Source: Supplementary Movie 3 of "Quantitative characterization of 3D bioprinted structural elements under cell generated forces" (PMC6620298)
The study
The authors 3D print thin beams made of living cells mixed with collagen-1 into a soft culture medium of packed, jammed microgels, and test how forces generated by the cells act on the beams as they vary the properties of the beam and of the surrounding microgel.

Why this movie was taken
It follows one beam under one combination of conditions. The beam contains GL261 mouse glioblastoma cells in 1 mg/mL collagen-1, and the microgel medium has a yield stress of 1.65 Pa. No load is applied from outside. Green is GFP expressed by the cells; the collagen and the microgel are not labelled. Confocal microscopy, single panel, with the beam lying horizontally. A title card comes first. A clock in hours is printed on the frames; the last usable frame reads 14.0 hr. The frame interval is not stated. Scale bar 1000 µm.

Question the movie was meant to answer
What happens, if anything, to the shape and cell distribution of the printed beam over the hours of imaging, and where along its length?

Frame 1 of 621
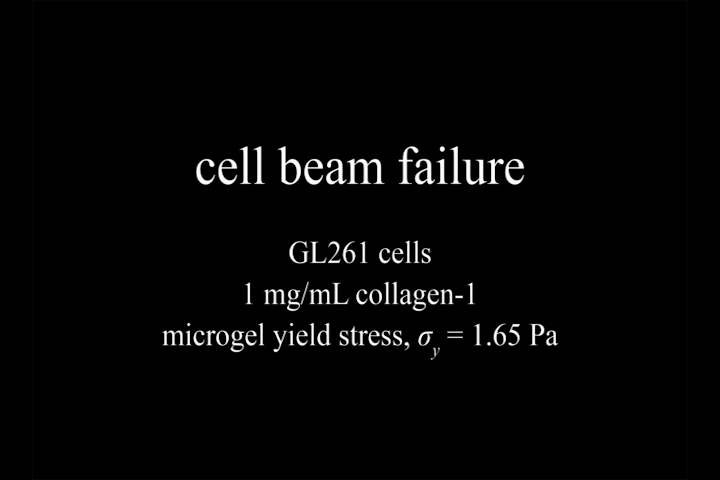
The system is a small artificial tissue: GL261 mouse glioblastoma cells dispersed in a thin printed beam of collagen-1, held in a bed of packed microgels. In other collagen cultures, cells grip fibrils through integrins, and actomyosin contraction pulls those fibrils inward. Neighbouring cells can then pull on one another through the shared network, so that the beam comes under tension, compacts and stiffens. At 1 mg/mL the collagen is a sparse, soft network that cells can probably rearrange easily.

The microgel resists like a weak solid until local stress exceeds its yield stress, here 1.65 Pa, and then it flows. The experiment therefore sets cell-generated tension against the cohesion of the beam and the grip of its surroundings. The beam could hold, shorten, buckle or break, depending on which gives way first. Only the cells carry GFP, so collagen strain and microgel flow must be inferred from how the cells move; a dark gap would mean cells have left, not necessarily that collagen has torn.

No living material is visible yet: this frame is a title card. It names the outcome "cell beam failure", but the beam's starting shape, and where or how it might fail, remain to be seen.

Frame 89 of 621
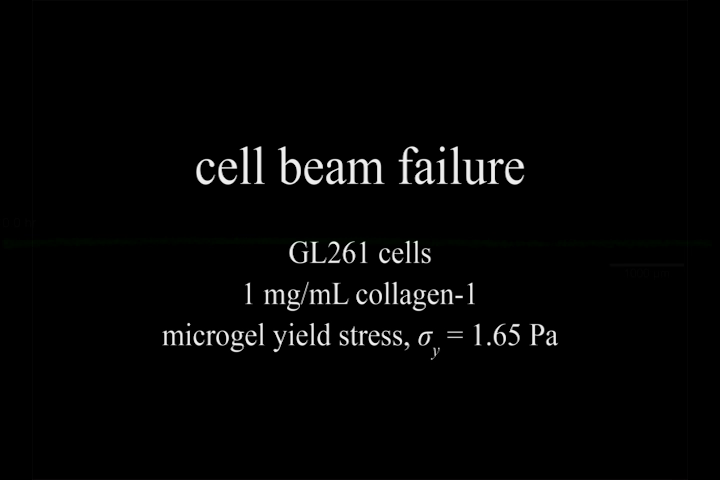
The cells have shown no behaviour yet, because the title card is only now fading into the first image, so the GFP signal emerging here is the edit and not cells switching on expression. What can just be made out is the starting arrangement: the GL261 cells appear to lie in one thin, nearly straight line along most of the field. Judged against the faint scale bar, this is a beam several millimetres long and probably only a few hundred micrometres wide at most.

That slender shape matters mechanically. Cells pulling on shared collagen along such a beam would add up to axial tension, while its long surface gives the microgel a large area on which to resist shortening. A locally thin or cell-poor stretch would then be a likely weak point, but the signal is still too dim to tell whether the cells are evenly distributed or the beam is continuous.

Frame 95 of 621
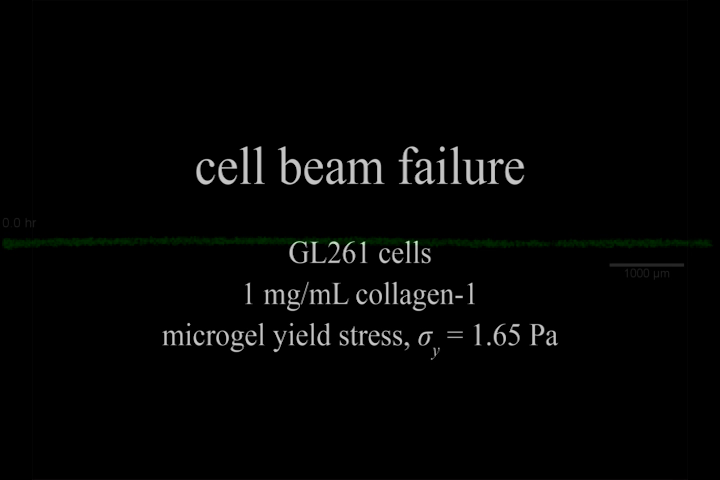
The cells have not yet acted: the clock reads 0.0 hr, and the brightening is still the fade-in, but the starting structure can now be read. The GL261 cells form a nearly straight strand about 9.5 mm long and only about 100 µm wide, so the beam is probably just several cell diameters thick. Its speckled GFP suggests many small cells or clusters spread through the collagen rather than a fused mass.

The cells are not evenly distributed. They thin out roughly three-quarters of the way along, about 2 mm from the end nearer the scale bar, leaving a faint, narrow stretch with small dark breaks. Because this is present at time zero, it probably comes from printing, uneven cell loading or the focal plane, and not from contraction. Unlabelled collagen may still bridge it. If the cells build axial tension, this is a candidate weak point, though nothing has yet tested it.

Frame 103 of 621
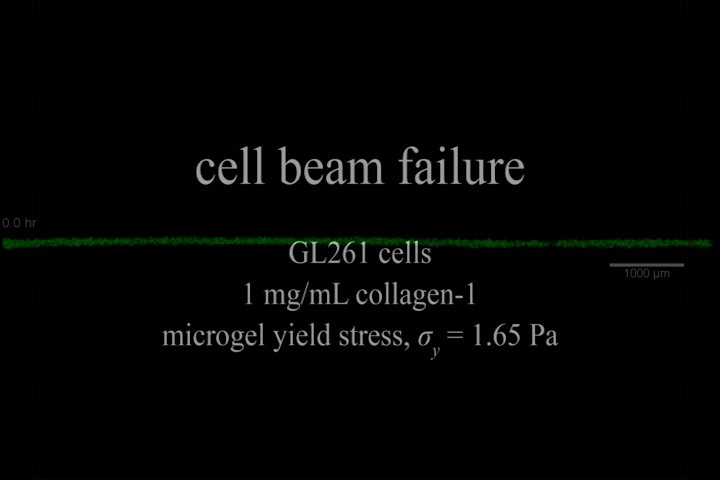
The beam has not visibly changed: the clock still reads 0.0 hr, and the GL261 cells keep the same positions and speckled pattern while the fade-in raises the GFP signal, so no contraction or migration can be read from this interval.

The clearer signal does strengthen one point about the starting structure. The cell-poor stretch about 2 mm from the end nearer the scale bar stays thin and broken while its neighbours brighten, so it is not simply an effect of the dim display. Fewer cells there probably means less local pulling and perhaps less cell-to-cell reinforcement of the collagen, while the denser segments on either side could draw on it. A cell layer lying out of the focal plane could still look the same, and the unlabelled collagen may be continuous across it.

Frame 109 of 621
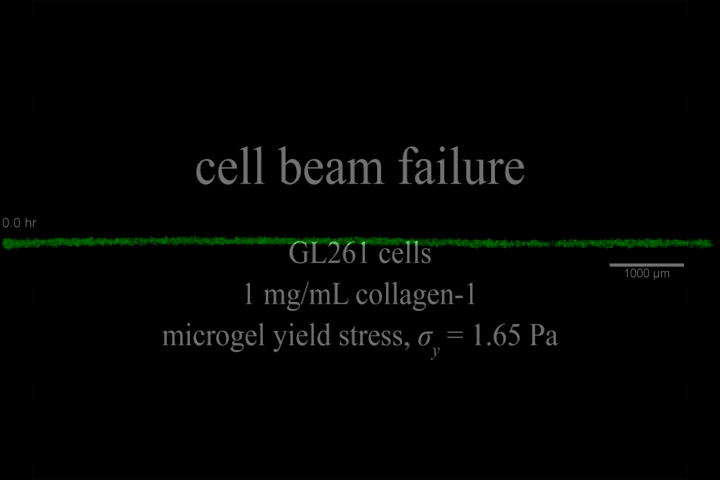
The cells and beam show no change, because the clock still reads 0.0 hr and the same speckles of GFP simply brighten as the title fades. The matching pattern therefore says nothing yet about whether the beam can hold against cell-generated tension; it appears to be one starting image, not a period of stability.

The clearer view adds one detail to the starting structure: the GL261 cells form a slightly thicker, rounded clump at the end far from the scale bar, whereas the opposite end is thinner. That clump was probably left where the printing nozzle started or stopped, since there has been no time for contraction to gather cells there. The beam thus begins with uneven ends as well as the cell-poor stretch, and any later shortening, thickening or gap should be judged against this baseline.

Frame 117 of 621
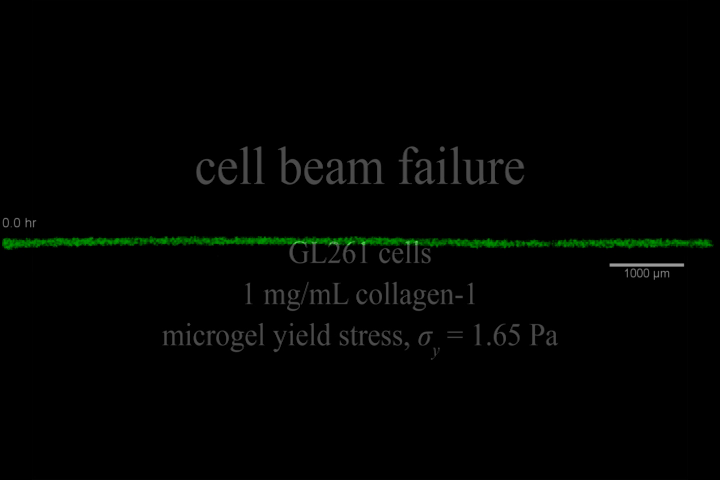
The GL261 cells and their beam remain in the starting state: the clock still reads 0.0 hr, and every speckle and sparse spot keeps its place while the fade-in brightens the GFP. No contraction, migration or tearing can be inferred.

The clearer baseline shows that the beam is not perfectly straight. Its middle is offset sideways by roughly 30 µm relative to its two ends, a very shallow bow that probably reflects the nozzle's path or slight settling of the microgel during printing. This matters because a slender beam tends to buckle along a bend it already has if its cells shorten it while the microgel resists. Only bending clearly beyond this bow should count as a response to cell-generated force, just as only a gap wider than the existing small breaks in the cell-poor stretch should count as failure.

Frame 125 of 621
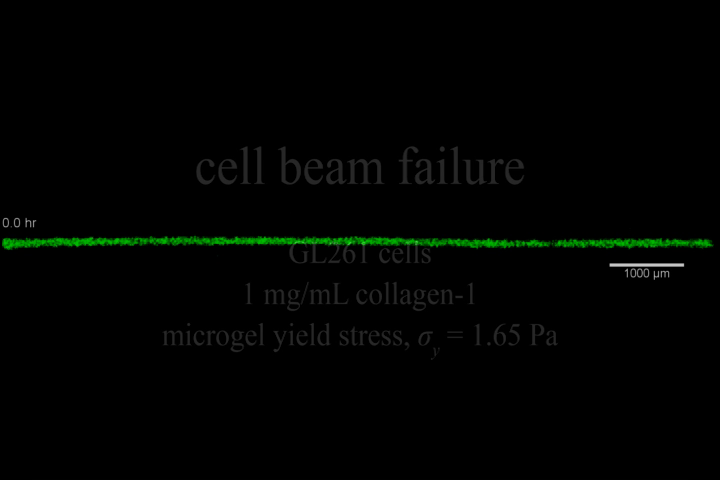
The GL261 cells and their beam are still in the starting state: the clock reads 0.0 hr and the speckles of GFP keep their places as the fade-in continues, so there is still no evidence of contraction, migration or failure.

The baseline now shows that the cells are confined to the printed strand. The beam's edges are ragged by roughly 15–30 µm, about the size of one or two cells, and no GFP-bearing cells can be seen in the microgel beyond them. That roughness probably reflects individual cells or small clusters at the collagen surface and the grainy microgel packing around it, rather than protrusions or invasion, although single cells are barely resolved at this scale. If the cells later compact the collagen, these edges should draw inward and the signal become denser; cells dispersing into the microgel would instead blur or widen the strand.

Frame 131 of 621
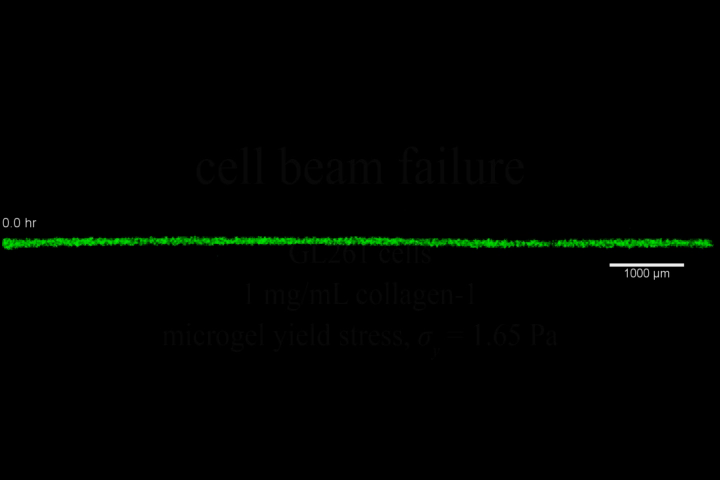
The GL261 cells and their beam remain in the starting state: the clock still reads 0.0 hr, and each speckle of GFP keeps its place as the last of the title fades, so there is no sign yet of cell-generated force or of the beam giving way.

The nearly clear view shows that cell density also varies on a finer scale. Between the middle of the beam and the cell-poor stretch, the strand is continuous in GFP but mottled, with brighter patches roughly 100–200 µm long separated by dimmer ones; one of the brightest lies just under 1 mm from the cell-poor stretch. These patches probably reflect chance clustering of cells during mixing and printing, or cells at different depths. If density sets how hard each segment pulls, contraction could start out uneven, with several local centres competing for the collagen between them.

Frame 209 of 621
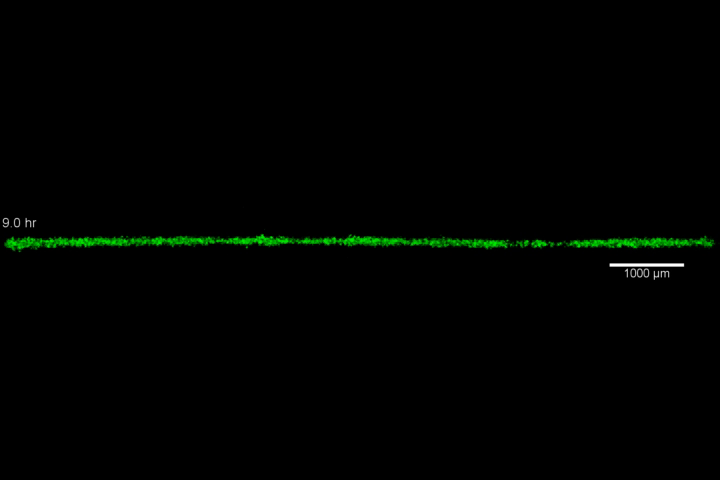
The GL261 cells are now gathering into denser segments separated by necks, and the cell-poor stretch is opening as predicted. In the first 3 hours the strand narrows by about a tenth and its GFP falls by about a fifth, most of it within half an hour; this could be early compaction of collagen or a small focus change. From about 4 hr it broadens again, but the necks do not.

Over 9 hours the two ends move by no more than a few tens of micrometres and the strand stays straight, so it neither shortens appreciably nor buckles. Two thickenings about 1.3 mm apart, one on the far side of the middle and one close to the middle, are clearest by 7–9 hr. The neck between them thins mainly after about 7 hr.

Cells are probably pulling collagen and neighbours toward denser regions, while the microgel's grip along the beam keeps that tension from shortening the whole strand. Migration and cell–cell adhesion could also contribute.

The weak stretch now spans roughly 0.8 mm, chiefly because cells of the near-end segment have withdrawn by about 150 µm, leaving a small island between sparse gaps. This looks like early failure, though unlabelled collagen could still bridge it.

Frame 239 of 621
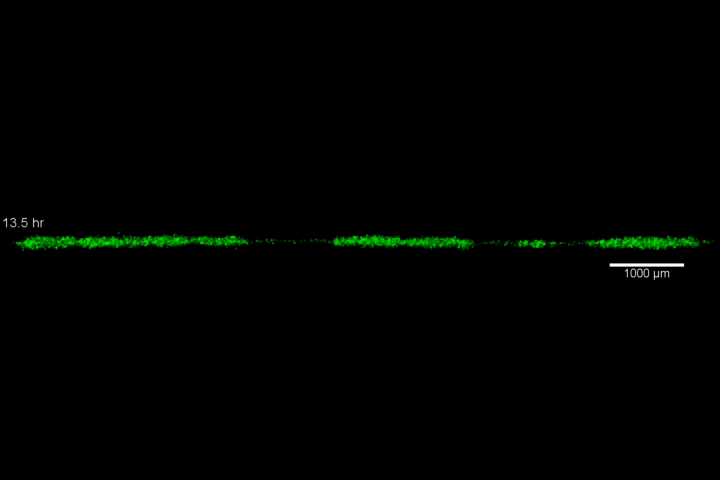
The strand of GL261 cells has now parted, probably under the cells' own pull, and the pieces are contracting. The neck between the two thickenings, still continuous at 9.0 hr, opens about 200 µm by 9.5 hr, then the gap widens fairly steadily to about 1.1 mm by 13.5 hr. In that first half hour cell clusters beside the gap, which had drifted by 10 µm per hour or less, jump back by 35–45 µm, whereas those about 1 mm away move less than 10 µm. This fits a tensed link giving way, with the microgel's grip limiting how far the recoil spreads, better than cells crawling apart.

The original cell-poor stretch also widens, from about 0.8 to 1.5 mm, as its neighbours retreat from a nearly stationary island. It was therefore not the only critical weak point: the most abrupt failure came elsewhere.

The three long segments shorten by roughly 20–30% and thicken, and even the outer ends draw in by about 200 µm. Cell tension thus probably now overcomes the microgel's grip locally. Cells left strung along both gaps may sit on residual collagen threads or be held by the microgel, so complete collagen rupture remains unproven.

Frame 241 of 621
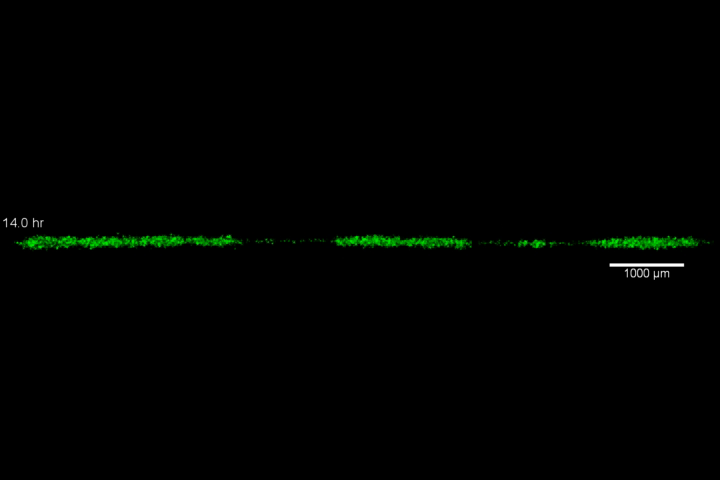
The GL261 cells are still shortening the broken pieces half an hour after the previous view, most clearly in the long segment far from the scale bar. Its torn end retracts by roughly 70–130 µm, while the facing end of the middle segment retreats only about 30 µm, so the larger gap widens to about 1.3 mm. The cell-poor gap also widens slightly, by roughly 50 µm, as both neighbours draw back from the still island.

Within the long segment the movement is graded. Clusters in the last 500–600 µm before the torn end shift together by about 55–65 µm, those about 1 mm in move half as far, those near the middle hardly move, and the outer end comes the other way by about 30 µm. The segment is therefore compacting from both ends toward its interior, probably as actomyosin pulls cells and collagen inward. The edge retreats farther than the clusters behind it, so some cells are probably also being left behind.

Most cells strung across the gap barely move, which suggests that any remaining collagen threads carry little tension. A stray cell beside the segment moves only about 15 µm, consistent with the beam slipping through locally yielded microgel, although one cell is weak evidence.

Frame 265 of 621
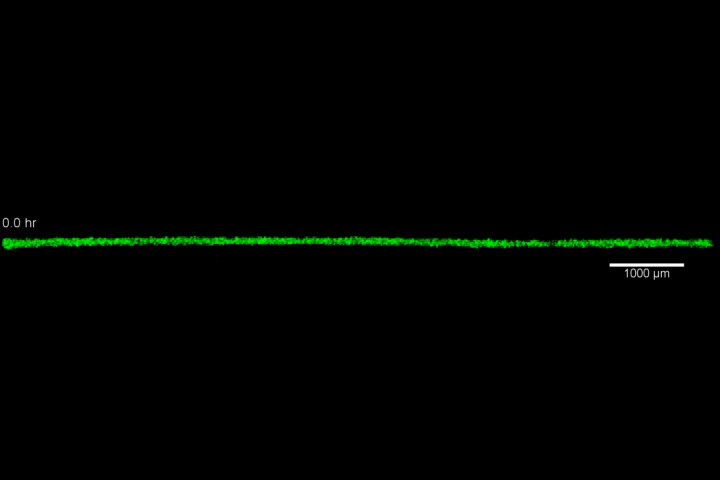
The beam has not healed: the clock is back at 0.0 hr because the movie replays from the start, so this return of the intact strand is an edit and not cells rejoining.

Set beside 14.0 hr, it shows that the larger gap opened where the GL261 cells first formed a continuous, mottled strand about 100 µm wide. That site was only a faint thin spot, with about 20% less GFP than is typical of the beam, one of several equally shallow ones; the cell-poor stretch was far sparser. Initial cell density alone therefore marked the site poorly. Tension building between neighbouring contracting regions, or weak collagen that cannot be seen, probably chose it.

The dense segments and island at 14.0 hr add up to about 6–6.5 mm of the original 9.5 mm, and the long pieces average about 120 µm wide, reaching 150 µm at their thickest. The segments thus shorten lengthwise while broadening by about a fifth, so cells and matrix are probably being gathered along the axis. A round strand keeping its volume would broaden by a similar amount, but volume cannot be judged without depth information. Total GFP is almost 30% lower than at the start, so some cells may be out of focus, dimmer or lost.

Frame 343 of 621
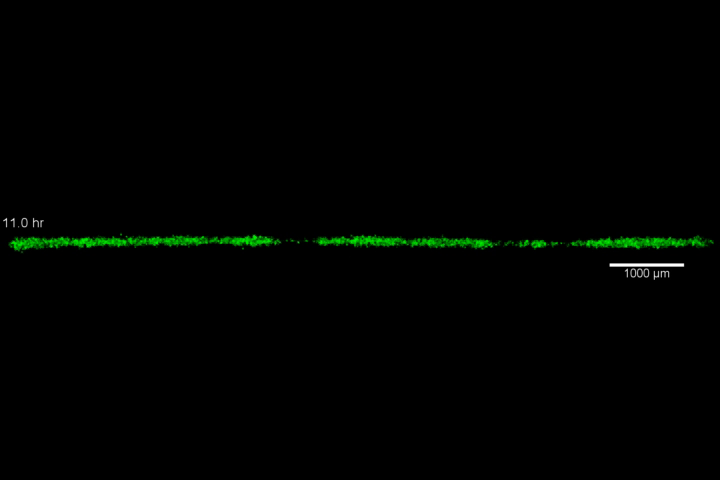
The GL261 cells appear to turn a faint thin spot into the later failure site over hours, then the strand gives way quickly. This is the same recording replayed, so it adds timing, not a second test. At the eventual larger break the strand is continuous at first but becomes distinctly sparser than its neighbours within the first hour or so. From about 4 hr the regions on both sides broaden and brighten while this neck stays thin with little change, and it weakens further only between about 7 and 9.0 hr. The nearby thickening hardly shifts during that build-up. Load may thus concentrate in a neck that neighbouring contraction does not reinforce.

By 11.0 hr that neck has become a gap of about 0.5 mm crossed by a few cells. The thickening has moved roughly 100–130 µm away from it, and the segment's far end about 70 µm toward it, so the segment is contracting from both ends. Stored tension released by the break could drive the torn end's recoil, but the far end's inward movement probably needs continued actomyosin contraction and slip against the microgel.

A stray cell beside the thickening follows by only about 50 µm, suggesting that nearby microgel is partly dragged along, although the cell may be tethered to the beam.

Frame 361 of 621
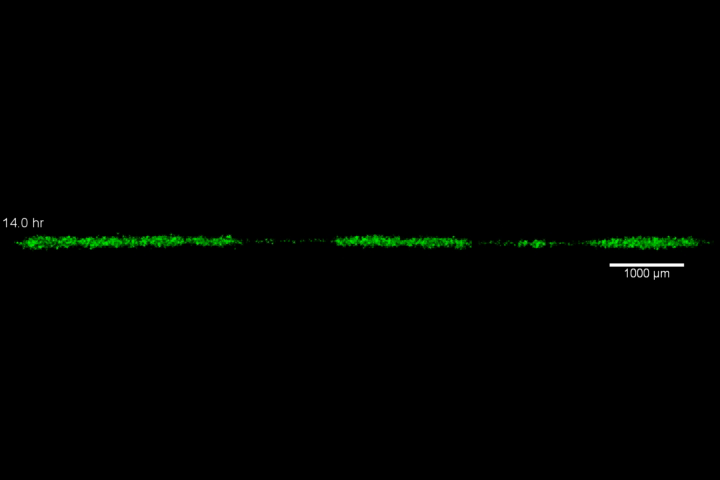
The GL261 cells keep contracting the broken pieces, and the larger gap grows from about 0.55 to 1.3 mm in three hours. The torn end of the long segment retracts about 500 µm and the facing end of the middle segment about 250 µm. Their pace diverges: clusters behind the torn end speed up from about 80 to 150 µm per hour, while those at the facing end slow modestly, from about 80 to 60 µm per hour. Passive elastic recoil alone should fade on both sides, so ongoing actomyosin contraction probably sustains the retreat; loss of tethers to the cells left behind, or weakening microgel grip, could also let the torn end go faster. Each long piece shortens by roughly a fifth from both ends, while the island stays put.

Some of the gap's cells are shed during this retreat. A small group at the torn edge moves inward until about 12.0 hr, then stops while the dense segment withdraws past it. The group has probably lost its load-bearing collagen link and is held by the microgel, though thin slack threads could remain.

The stray cell beside the segment follows by about 100 µm, roughly a third as far as its neighbouring thickening, so slip against the microgel now probably outweighs drag.

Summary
GL261 cells in collagen-1 behave as a contractile tissue held by a microgel that probably slips once its yield stress is exceeded. In other collagen cultures, actomyosin pulls fibrils through integrins; GFP here shows only the cells.

At 0.0 hr the beam was about 9.5 mm long and 100 µm wide, with one cell-poor stretch. It narrowed and dimmed slightly in the first 3 hours (compaction or focus), then broadened from about 4 hr except at a few necks. Until about 9 hr its ends barely moved, while cells gathered into thickenings and the cell-poor region opened to about 0.8 mm. Between 9.0 and 9.5 hr a second, initially continuous region parted with an abrupt local recoil, reaching 0.5 mm by 11.0 hr and 1.3 mm by 14.0 hr.

Three long segments and a small island remained. The long segments shortened from both ends and broadened by about a fifth, to about 120 µm on average, probably through sustained contraction with slip against the microgel. Retreat at the larger gap sped up on the long segment's side and slowed modestly on the other.

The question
The beam fails: it stays straight, loses its even cell distribution and separates into contracting pieces. One gap opens roughly a third to a half of the way along from the end far from the scale bar. The other region, about two-thirds to four-fifths along, includes the initial cell-poor stretch and a stranded island. Frames 131 (0.0 hr), 209 (9.0 hr), 343 (11.0 hr) and 241 or 361 (both 14.0 hr) show this.

The movie answers clearly for shape and cell location, but only partly for mechanism. Collagen rupture, force and microgel flow are not seen, and the replays are the same single beam, not repeats. In the paper's companion Movie 4 a 3T3 beam (2 mg/mL collagen, yield stress 0.75 Pa) shortens by about 14% by 17 hr without breaking. Cells, collagen and medium all differ, so that contrast does not say which one decides failure.

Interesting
1. The larger gap formed where cells were initially continuous, at one of several faint thin spots. Its neighbours later broadened while it did not. Local contraction may deepen a small defect, or hidden collagen flaws may choose the site. The location is certain, the cause only moderately supported. Image collagen by reflectance in replicate beams, and print deliberate cell-poor sites.

2. Long pieces of about 1.3–2.9 mm remained, each contracting from both ends toward a nearly still interior, and recoil at the break faded within about 1 mm. Microgel grip may let tension build with distance from a free end, setting a fragment length. This is speculative with so few pieces. Vary yield stress and beam length, track beads in the microgel, and inhibit myosin with blebbistatin before and after breakage; inhibition should stop active retraction but not elastic recoil.

3. Scattered cells stayed behind in the gaps and just beyond the shortened outer ends. They may have lost their collagen links, or cling to slack threads. Shedding is fairly clear, its cause uncertain. Image collagen and cell viability together, then cut suspected threads with a laser.

